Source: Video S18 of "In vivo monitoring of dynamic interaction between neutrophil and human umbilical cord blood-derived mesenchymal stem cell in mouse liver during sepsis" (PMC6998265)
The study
The authors inject human cord blood mesenchymal stem cells into mice, induce sepsis with lipopolysaccharide (LPS), and use two-photon intravital imaging to watch how host cells in the liver behave.

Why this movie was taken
It belongs to preliminary imaging of the GFP-positive cell types in the liver of anaesthetised CX3CR1-GFP+/− mice. Green is endogenous GFP, in cells the authors call hepatic stellate cells; a companion movie shows liver capsular macrophages. Blue is second harmonic generation, which reports fibrillar collagen. The text describes the liver as inflamed, but the caption gives no treatment. The small pale spots and yellow-orange specks are not explained. Single panel; one frame per minute, printed clock 00:00:00 to 00:34:00 (34 min). Methods: stacks 40 µm deep, 1 µm steps. Scale bar 40 µm.

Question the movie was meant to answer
What do the green cells look like, where do they lie relative to the blue signal, and what do they do over time?

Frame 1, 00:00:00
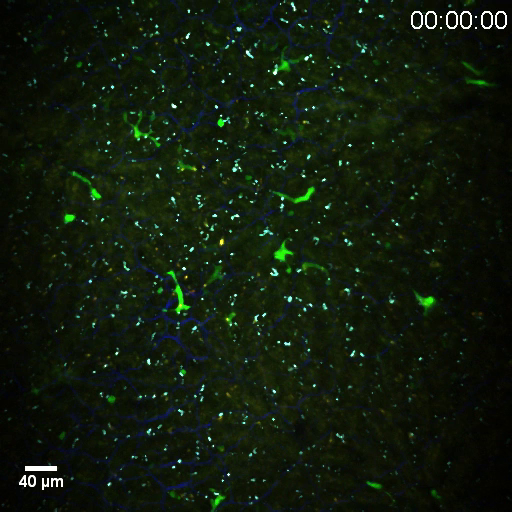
This is the liver of a living mouse, where hepatocyte plates are threaded by sinusoids and supported by sparse collagen. GFP reports activity of the CX3CR1 locus, the gene for the fractalkine receptor. In other work this marks monocytes, capsular macrophages and some dendritic cells, while most Kupffer cells are negative. The authors call these cells hepatic stellate cells, which normally wrap sinusoids, store vitamin A and make collagen when activated. Shape and reporter alone cannot settle which they are. The movie asks whether they stay anchored, extend and retract processes, or crawl.

At the start, the GFP-positive cells are sparse and varied. One sends several curved arms from a small body, others are stout and short-armed or drawn out over about 50 µm, and a few are compact and round at roughly 10 µm, as monocytes would be. Fibrillar collagen forms a thin, discontinuous mesh with no thick scar-like bands. One elongated cell lies against a denser patch, but many others lie between fibres, and a projected stack could create apparent contact. The small pale spots are probably autofluorescent, perhaps vitamin A droplets; most lie outside the GFP-positive cells, which if so would weaken the stellate label. A single frame cannot show motility or inflammation.

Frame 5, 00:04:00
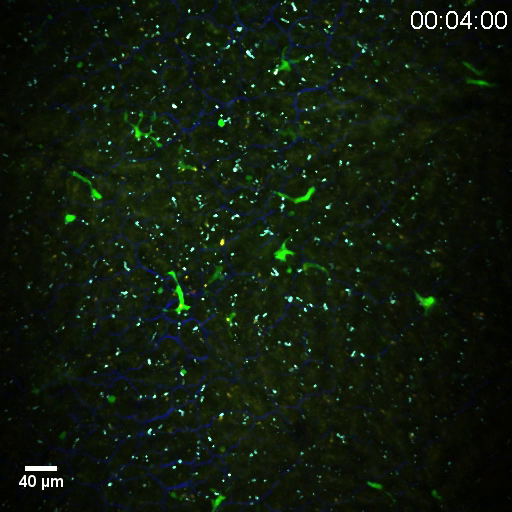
The GFP-positive cells are holding their positions and shapes over these four minutes. The branched cell keeps the same curved arms, the elongated cell keeps its forked foot against the collagen, and no process clearly extends or retracts. The compact round cells also stay put. In other work, patrolling monocytes crawl along vessel walls at several micrometres per minute, enough to be displaced visibly here, so these are probably resting or adherent if they are monocytes at all. Anchorage suits stellate cells, but resident macrophages and dendritic cells can be just as still, so identity remains open.

Collagen now reads as a fainter-to-clearer polygonal mesh, more continuous than I first described. Fibrils are not assembled on this scale in minutes, so a slight change in sampled depth is more likely than deposition. The pale spots keep their arrangement too, which suggests material held in fixed tissue rather than carried by blood.

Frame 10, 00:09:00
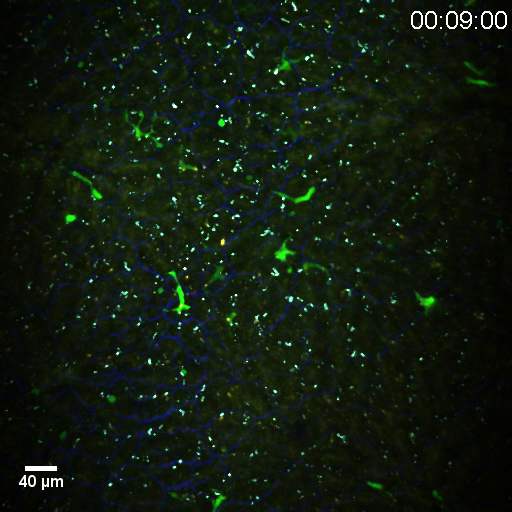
The GFP-positive cells remain anchored, now over nine minutes. The branched cell keeps its curved arms, the star-shaped cell its fine process, and the elongated cell its forked foot beside the collagen. Any differences at process tips are no larger than frame-to-frame variation, so if these cells survey their surroundings, they do so too slowly or finely to register here. The compact round cells have not crawled or left either, which strengthens the case against active patrolling but does not distinguish stellate cells from resident myeloid cells.

The collagen mesh is clearer again, with over 40% more signal above background than at the start, and outlines polygons roughly 20–45 µm across. Most of the gain lies along existing lines, but thin segments also become visible where none could be seen. New fibrils would not complete a mesh in nine minutes, so a small shift in sampled depth remains likelier than deposition. The polygons could be fibres around hepatocytes or small groups of them, or the collagen meshwork of the capsule, which gives much of the liver's harmonic signal in other work (PMC5614464).

The pale spots also hold their pattern, many lying inside the polygons. They could therefore be hepatocyte lipofuscin as readily as stellate-cell vitamin A, making my earlier use of them against the stellate label weaker.

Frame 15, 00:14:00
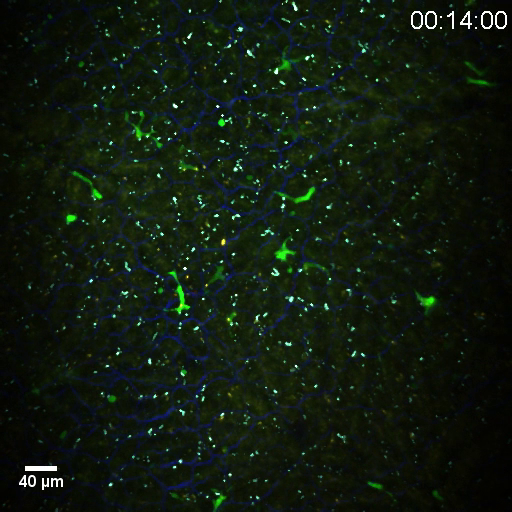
The GFP-positive cells stay anchored through fourteen minutes. The branched, star-shaped and elongated cells keep their bodies and main processes in place, and the compact round cells still do not crawl. No new GFP-positive cell clearly enters the field, so these five minutes give no sign of monocyte recruitment, although arrivals could be too infrequent for so short a window. The larger cells lose only a few per cent of their GFP, so there is no sudden leak of the kind a ruptured membrane would give. A dim patch beside the branched cell, perhaps part of another arm, fades by about a third without moving; it is probably leaving the sampled depth, although thinning or withdrawal of an arm cannot be excluded.

A few yellow-orange specks overlap GFP-positive cells, including the forked foot of the elongated cell, and stay with them. These may be autofluorescent material inside the cells, such as lipofuscin or ingested debris. Ingested debris would favour a macrophage, but overlap within a projected stack does not prove uptake.

The collagen mesh gains only about 5% more signal and keeps the same layout, so its clearing is levelling off. This fits tissue settling in depth better than continuing deposition. The pale spots are likewise fixed.

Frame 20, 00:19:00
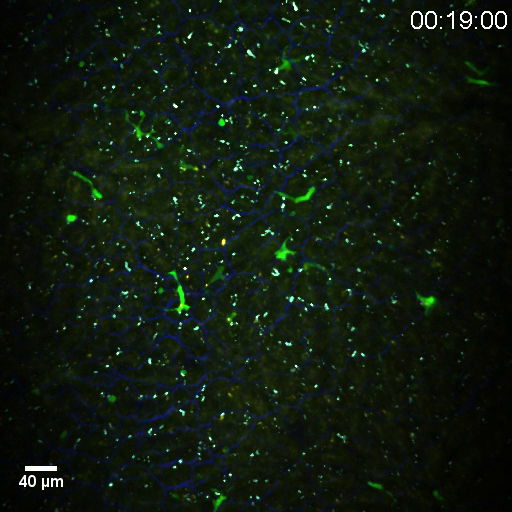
The GFP-positive cells still show no clear change in place or shape, so their anchorage now spans nineteen minutes. Cell bodies are displaced by only about 2 µm, and most of that is a drift shared by the whole tissue, so the cells' own movement is well below 0.1 µm per minute for most of them. The branched cell's curved arms and the star-shaped cell's points also keep their lengths and angles. In other intravital work, branched CX3CR1-GFP cells in the liver parenchyma kept their bodies still but moved their processes at about 1 µm per minute even without fibrosis, and nearly all carried monocyte or macrophage markers (PMC10945343). Sustained surveying at that rate would carry a tip several micrometres and should have shown here. These cells are therefore either unusually quiet for that population, suppressed by the preparation, or of another type, though brief or fine protrusions could be missed.

The compact round cells neither spread nor leave, so there is no sign of one maturing into a branched form. The collagen mesh keeps its layout, and the cells do not visibly pull on or remodel it, so its proximity alone does not show stellate-cell activation.

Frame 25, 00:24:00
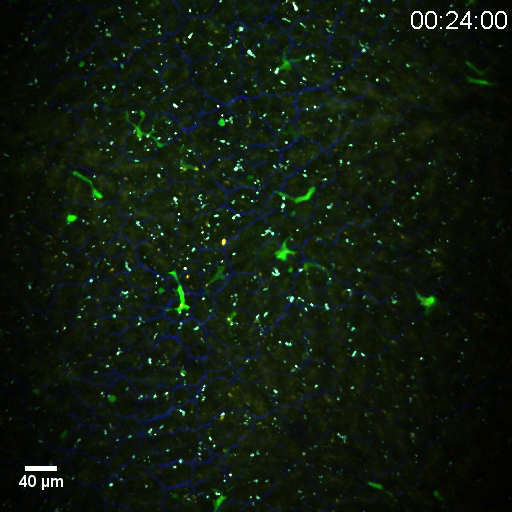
The GFP-positive cells again neither travel nor visibly remodel, extending their anchorage to twenty-four minutes. The branched cell keeps its looped arms, the star-shaped cell its points and the elongated cell its forked foot. No cell closes on a neighbour, divides or leaves.

The dim cells are as still as the bright ones. A faint, broad cell near the elongated one keeps both its outline and its low GFP, so the difference in brightness is a lasting one. It probably reflects different depths or different CX3CR1 promoter activity, and could mean more than one cell type is present.

The compact round cells have now stayed put long enough that brief pauses in patrolling are an unlikely explanation for all of them. Firmly arrested monocytes or rounded resident cells fit better. The collagen mesh and pale spots are unchanged, giving no sign of matrix remodelling.

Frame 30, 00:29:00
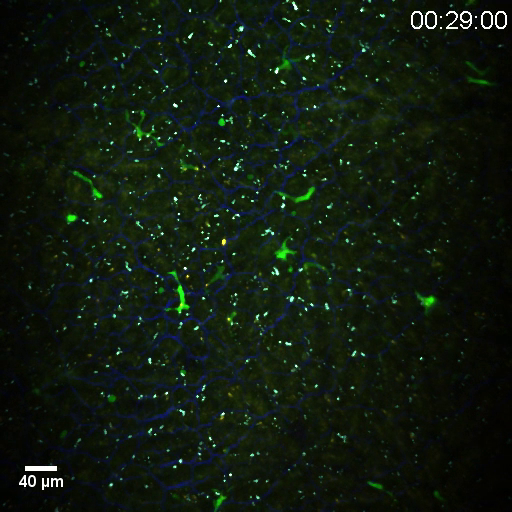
The GFP-positive cells remain anchored through twenty-nine minutes, with no travel, division or sustained change in their main processes. The branched cell keeps its looped arms and the star-shaped cell its points at each minute, so there is no sign of an arm reaching out and returning between the times compared earlier. Only excursions shorter than a minute, or too fine to resolve, could be missed. The compact round cells also stay put; some may be cells elongated along the depth axis and seen end-on.

The one new event lies beside the dim, curved cell next to the star-shaped one. Two autofluorescent specks, one on either side of it and about 30 µm apart, begin to brighten together from 00:25 and keep rising without moving. Their signal spans the GFP and longer-wavelength channels, so they are not new CX3CR1-GFP cells. They may be pigment or oxidised material forming in stressed hepatocytes, perhaps under the laser, or material moving into the sampled depth. The abrupt onset is not explained by the slow drift alone, and the cell does not visibly respond.

Such uniform stillness fits resident cells in intact tissue, but poor perfusion or cooling under anaesthesia could also suppress motility. Blood flow is unlabelled, so the movie cannot exclude this. The collagen mesh again gives no evidence of remodelling.

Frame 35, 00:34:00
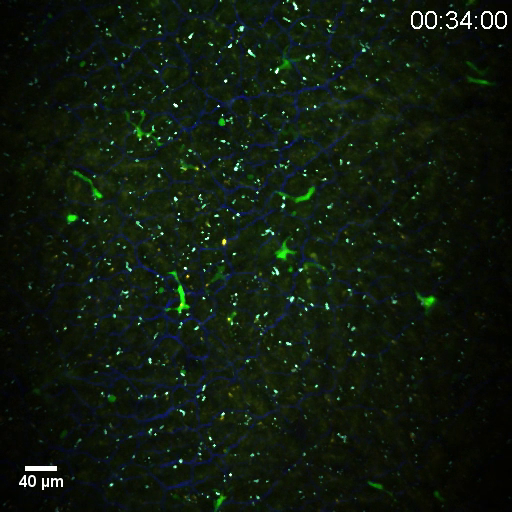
The GFP-positive cells end the movie as they began, anchored and largely stable in shape for thirty-four minutes. The branched cell keeps its looped arms, the star-shaped cell its points and the elongated cell its forked foot, and the compact round cells have not crawled or left. The two autofluorescent specks beside the dim, curved cell are brighter still but have not moved.

The faint, broad cell beside the elongated one has dimmed gradually, by about a fifth since the start, without changing outline. Most other GFP-positive cells have also dimmed, but unevenly: the elongated cell has lost about a tenth, others up to nearly a third. Loss this uneven suggests bleaching combined with a small depth shift, rather than a shared fall in CX3CR1 promoter activity. The faint cell's low GFP could therefore still reflect its depth, weaker expression or a different cell type.

Overall, the movie shows sparse, varied, sedentary cells among a collagen mesh, some close to fibres and many between them, with no visible matrix remodelling. That suits stellate cells but equally resident macrophages or dendritic cells, and since CX3CR1 is mainly a myeloid marker in other work, the stellate label would need desmin or vitamin A evidence. Nothing here reveals inflammation-driven recruitment.

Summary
In the liver, hepatocytes, sinusoids and a thin collagen scaffold provide a framework in which sparse CX3CR1-GFP-positive cells sit. From 00:00 to 34:00 these cells stayed anchored. The branched cell kept its curved arms, the star-shaped cell its points and the elongated cell its forked foot, while compact cells neither crawled nor spread. No recruitment or division was evident. Displacements of up to about 3–4 µm include some 2 µm shared by the whole tissue, so they mostly reflect drift. One local event stood out: two autofluorescent specks beside a dim, curved cell began to brighten together at 25:00 and rose until the end without moving.

Collagen became about half as clear again by 14:00, held a plateau, then faded by a few per cent, always in the same polygonal layout. Most GFP-positive cells dimmed gradually, by about a tenth to nearly a third, and a faint patch beside the branched cell lost about two thirds of its signal. A depth shift probably explains the clearer collagen and, with bleaching, the uneven dimming; neither requires matrix deposition or lower promoter activity. Such stability suits resident cells holding fixed niches, but reduced perfusion or cooling could also suppress movement, and LPS treatment is unstated.

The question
The movie answers this partly. The GFP-positive cells are branched, star-shaped, elongated or compact, already clear at 00:00. Frames from 09:00 onward best show them relative to collagen: some lie along or beside fibres, including the elongated cell, but many lie within the mesh. Projection through up to 40 µm prevents proof of contact, and the mesh could surround hepatocytes or belong to the capsule above them. Comparing 00:00, 19:00 and 34:00 shows that they essentially stay put, with no sustained process extension, or matrix remodelling; finer or briefer motion could be missed, and the fading patch leaves one possible arm withdrawal open. The movie does not establish that they are stellate cells, because shape, stillness and a mainly myeloid reporter also fit macrophages or dendritic cells.

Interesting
The GFP-positive cells are sparse: roughly two dozen occupy a field about 640 µm wide. In other work, stellate cells make up 5–8% of liver cells (PMC5721720), which should give many more in this volume, so these may be a myeloid population or only a labelled subset. Branched CX3CR1-GFP cells in liver parenchyma were nearly all monocytes or macrophages in one study, but moved their processes at about 1 µm per minute (PMC10945343), unlike these. I am moderately confident that they are myeloid, though depth loss could hide cells. Co-staining for desmin, F4/80, CD11c and MHC II, with counts per volume, would test this.

Compact cells remain still for 34 minutes, unlike patrolling monocytes, which average about 7 µm per minute in mouse sinusoids (PMC4072804). In the companion control film, taken at the same frame rate, some compact GFP-positive cells crawl about 50 µm in half an hour, so such motion would have been seen here. In the companion LPS-only film, branched and compact cells mostly stay within about 10 µm, part of it probably tissue drift. The likeness does not prove treatment, since depth and region may differ. The still cells could be arrested monocytes, rounded resident cells or elongated cells seen end-on. Labelling plasma and Ly6C, inspecting individual depth planes and comparing saline with LPS at matched depth would distinguish these options.

Autofluorescent specks persist within or over some GFP-positive cells, including the elongated cell's foot, while the two near the curved cell appear late. The persistent ones might be ingested debris, lipofuscin or overlying hepatocyte material; the late ones might be pigment formed under laser or tissue stress. Persistence and late onset are clear, containment and cause uncertain. Spectral imaging with single-plane reconstruction and lysosomal LAMP1 staining would test uptake, repeating at lower laser power would test photodamage, and retinoid fluorescence would separately test for vitamin A.

